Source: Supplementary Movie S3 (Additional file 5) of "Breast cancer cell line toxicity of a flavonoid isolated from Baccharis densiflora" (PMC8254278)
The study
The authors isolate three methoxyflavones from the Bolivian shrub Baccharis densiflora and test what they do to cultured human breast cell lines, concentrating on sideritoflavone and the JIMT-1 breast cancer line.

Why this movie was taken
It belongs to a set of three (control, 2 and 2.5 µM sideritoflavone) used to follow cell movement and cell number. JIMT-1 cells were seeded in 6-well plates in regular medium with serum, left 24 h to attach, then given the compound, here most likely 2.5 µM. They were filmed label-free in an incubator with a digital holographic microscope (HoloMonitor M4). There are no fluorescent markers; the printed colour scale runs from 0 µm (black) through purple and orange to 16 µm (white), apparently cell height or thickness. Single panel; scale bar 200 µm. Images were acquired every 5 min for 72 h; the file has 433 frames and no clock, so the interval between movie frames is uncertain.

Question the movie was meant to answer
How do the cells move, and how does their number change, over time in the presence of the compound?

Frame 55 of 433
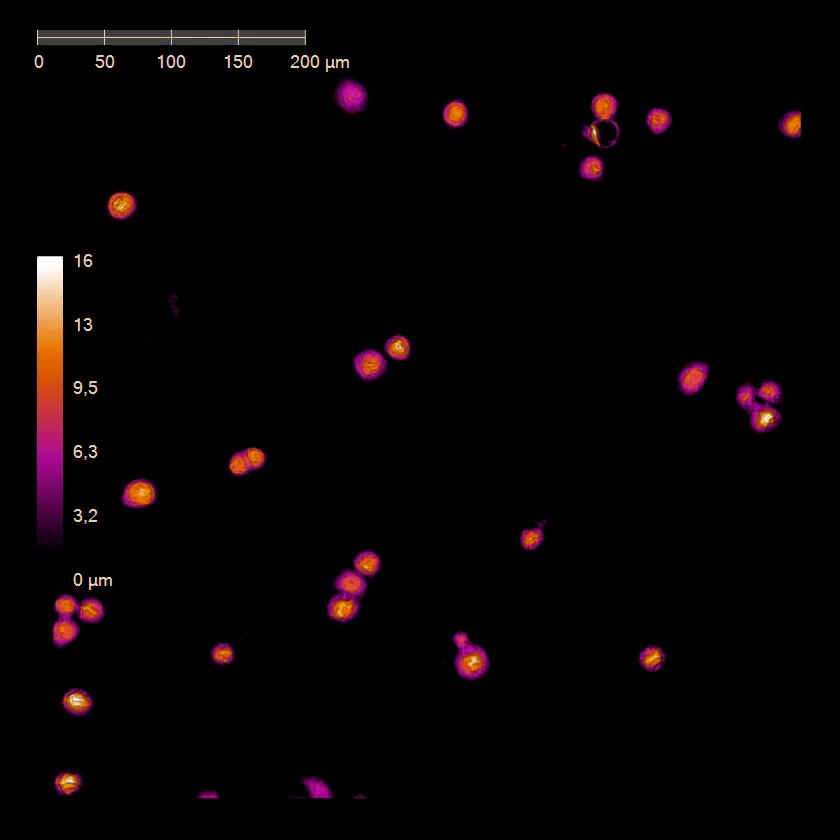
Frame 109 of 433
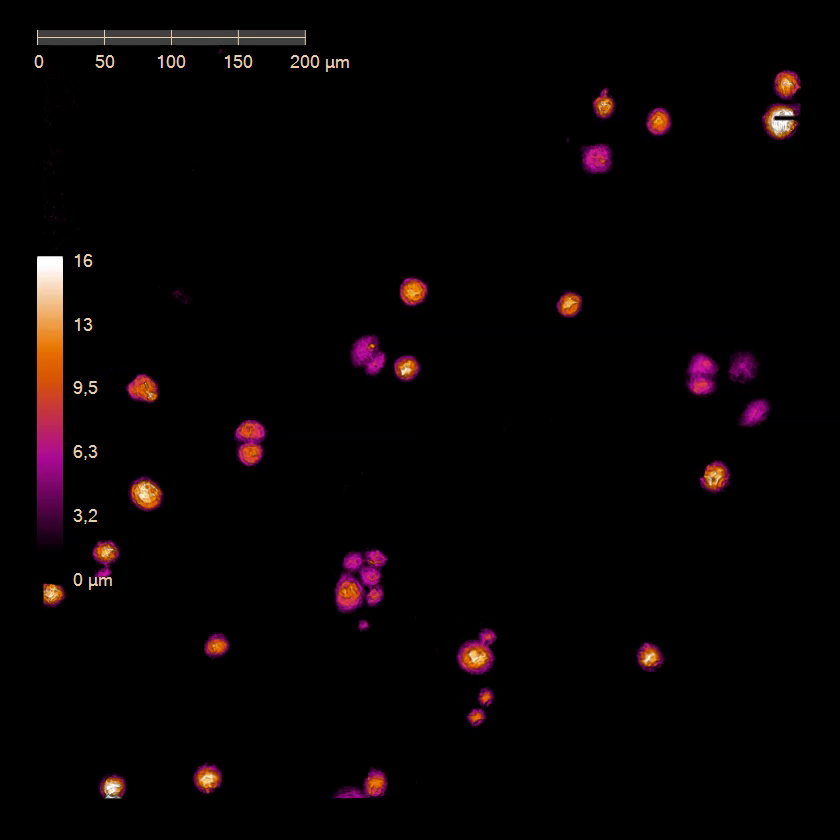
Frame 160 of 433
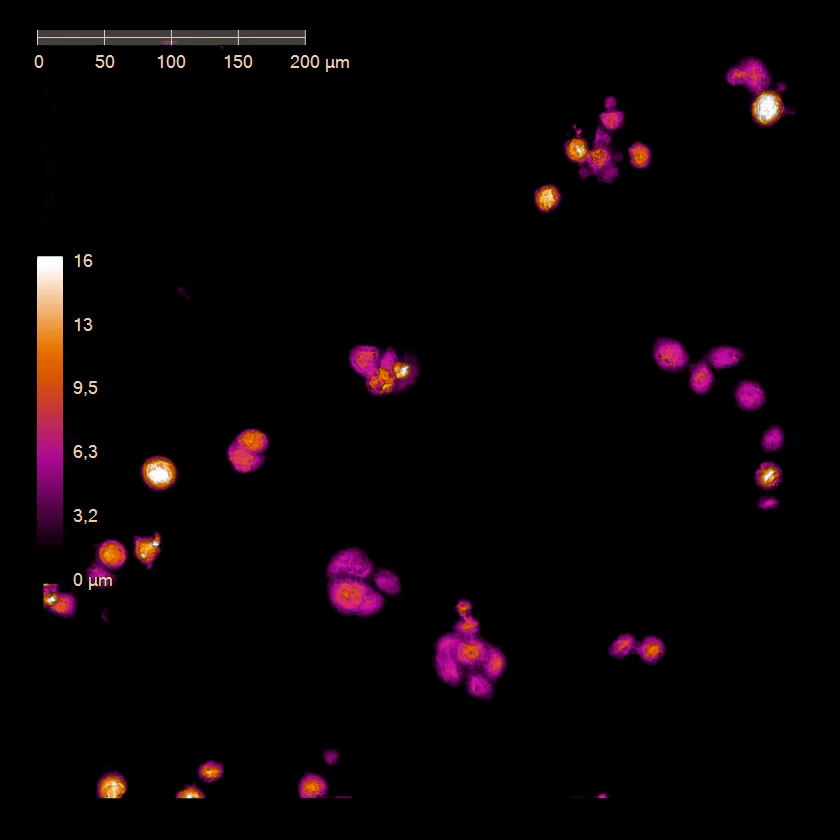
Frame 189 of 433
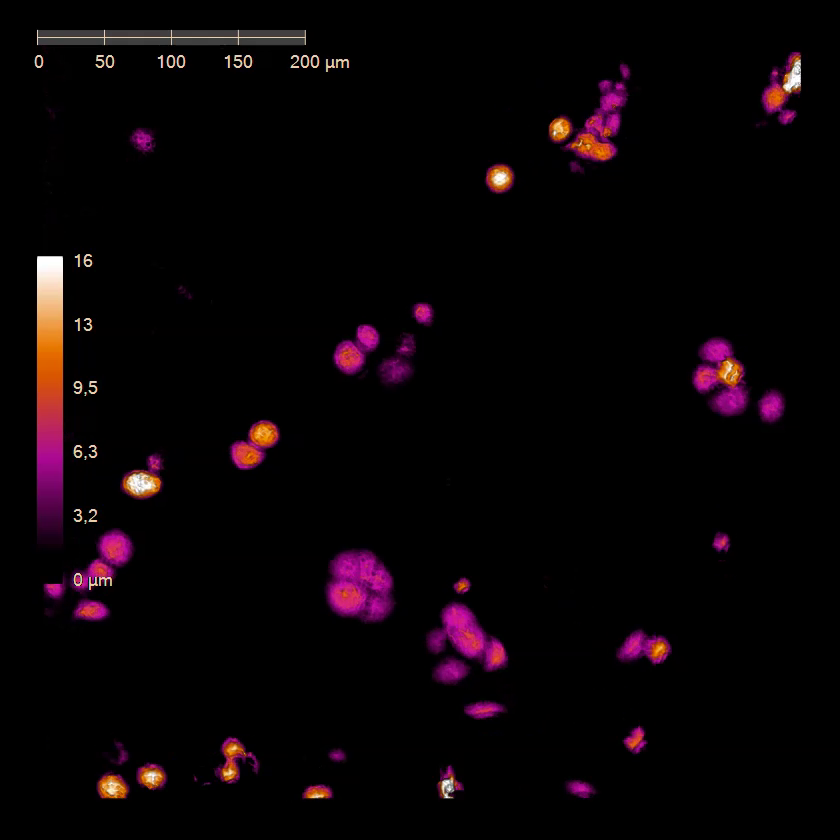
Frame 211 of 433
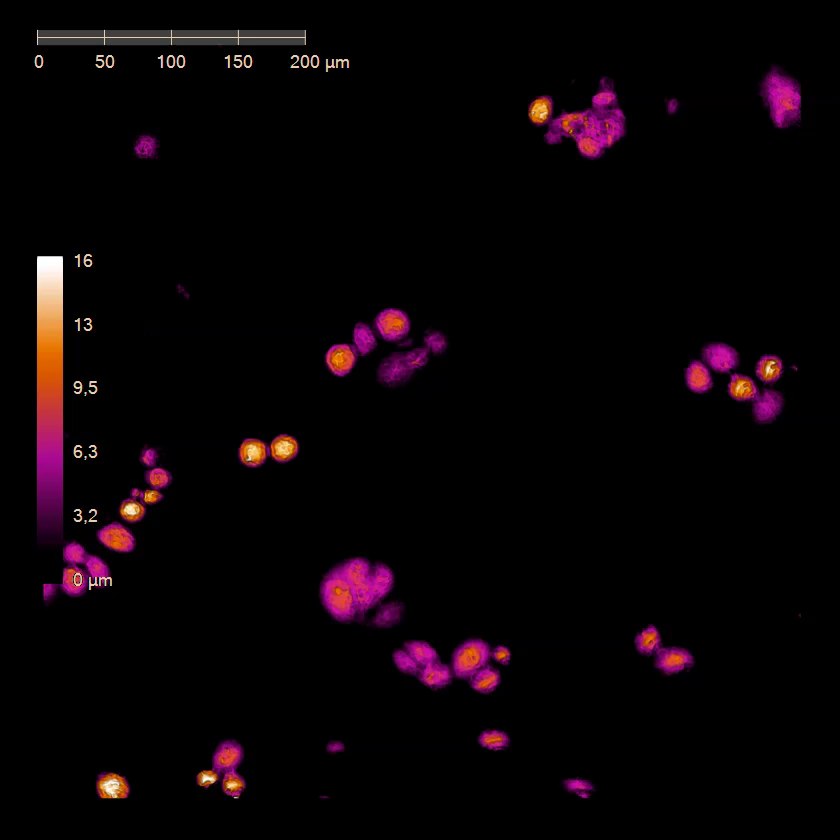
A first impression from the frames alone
Rounding recurs in families at about one cell-cycle interval. Seen: one tall cell divides between frames 25 and 38. Its two daughters become tall and dense at about 186–198 and leave that state at 223–235. Two of the resulting cells round together at about 371–376. Rounding therefore starts about 150–170 frames and then about 140 frames after birth, or 23–29 h if each frame is 10 min. In the lower-central island, two cells divide at 87–99 and probable daughters contract into balls at about 235–272, a similar delay. Inference: much of the 'weak adhesion' rounding is timed mitotic entry followed by delay, because random detachment should not keep cell-cycle time. The notes left these two explanations open. Caveat: few lineages, and identities inside islands are uncertain.

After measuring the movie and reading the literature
Cell rounding follows the division clock
In four of four sister pairs followed in a drug-treated breast cancer culture, sisters balled up within about 10 frames of each other, roughly one cell cycle after birth; the one untreated pair followed did so too, so the timing looks normal, while the balled state appears to last longer with the drug.

Two things should be said first. These movies carry no chromosome marker, so whether a ball is a mitotic cell cannot be tested here. And an automatic test for neighbours rounding together found nothing in this movie (p about 0.95); since its detector missed the pairs visible by eye, it decides nothing. What follows rests on hand-traced families.

In this movie 4 of 4 sister pairs that could be followed rounded 124-154 frames after birth, with sisters 0-10 frames apart. The focal mother divides at frames 35-36; both daughters are tall near frame 188-190, stay so for about 37 frames, and exit at 224-228 with heavy blebbing, leaving three main cells. Pairs at lower right and in the right cluster behave alike; one identity there is only probable. The next focal generation is less neat: two of three cells round, about 0-16 frames apart, and the third stays flat to the end. The central island cannot be resolved.

The control clarifies the meaning. The one untreated pair traced rounds 172-176 frames after birth, four frames apart, and smaller neighbours divide after about 120-130. Family timing is thus not a drug effect but resembles the ordinary cell cycle, as published for other cells (PMC6303304). The first reader's 'timed mitotic entry' is well supported for these pairs, but 'much of the rounding' is not: nearly half of detections are already tall when filming begins.

The 'delay' part is less secure. Allowing for lost tracks, median rounded time is 11 frames in control, 55 at 2 uM and 43 here, and the treated cells timed by eye agree. But 20 of 39 onsets here have no seen end, plain medians do not separate this movie from control, the effect is not dose-ordered, there is one field per condition, and one control cell also appears to re-spread undivided.

The paper uses these movies for motility and counts. It reports G2 accumulation, suggests DNA damage, and notes that mitotic cells are lost from its flow assay; rounding and mitosis length are not mentioned. What remains as new is a possible partly antimitotic action of sideritoflavone, about even odds. Phospho-histone H3 and spindle staining, or H2B time-lapse, would settle it.

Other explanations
1. Weak adhesion / random detachment. For: 48% of detections tall in frames 0-72; balls drift. Against: 4 of 4 pairs round together after about one cycle spread. About 15% for the traced events; likely real for many early tall cells.
2. Sisters share surroundings or contact, so detach together. For: they are adjacent. Against: two adjacent right-cluster pairs born about 50 frames apart round about 30 frames apart, earlier-born first, one identity only probable. About 10%, not excluded.
3. A drug event at one clock time. Against: onsets near f188, 193, 220, 240 and 373 differ.
4. Apoptotic contraction. Against in the focal family: blebbing is followed by spread cells. Not excluded for balls that left the field.
5. For the longer rounded state: one field per condition, different crowding and initial attachment, and informative track loss (20 of 39 onsets here have no seen end). This is the main threat to the drug-effect part, about 35-40%.
6. Display scaling: control bar ends at 23 um, treated at 16; converted through each bar before comparison.

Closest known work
Nearest opened: PMC6303304 (passages). Leukaemia cells, label-free; sister cycle lengths correlate (r=0.85 vs 0.25 for random pairs; mean difference 2.3 h of 19.7 h) and time-to-death under vincristine correlates between sisters. It already covers the family-timing idea. Left as new: the same seen in JIMT-1 with sideritoflavone, read as rounding, plus a possible long rounded state.
PMC11768088 (passages): methoxyflavone review; relatives give G2/M arrest; sideritoflavone appears only for cytotoxicity and signalling in the passages returned.
PMC8254278 (source, opened): G2 accumulation only.
Not opened, abstracts only: PMC5711930 (arrest and slippage with tubulin-binding agents in HeLa and breast cancer cells); PMC4160194 (holographic detection of cell-cycle arrest). Search 'sideritoflavone' returned only the source paper. Source ref 34 (Beutler) may be from a group that studied flavone-tubulin binding; from memory, unchecked.

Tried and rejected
1. Local-synchrony permutation test (R=40/60 px): main p=0.95/0.93, control 0.97/0.88, 2 uM 0.32/0.03. Not relied on in either direction: the detector missed known pairs, and the single p=0.03 is one of six tests.
2. Plain episode durations at 9.5 um: medians main 10 and 9, control 8 and 11, 2 uM 16 and 14 frames; no difference in median between this movie and control. Only the tail differs for later onsets (24 frames or more: 0.28, 0.15, 0.36); for early onsets 0.28, 0.19, 0.36. Tracks fragment.
3. Uncensored durations in the stricter tracking: medians 18, 5 and 20 frames.
4. First montage mis-cropped; one segmentation run gave no output.

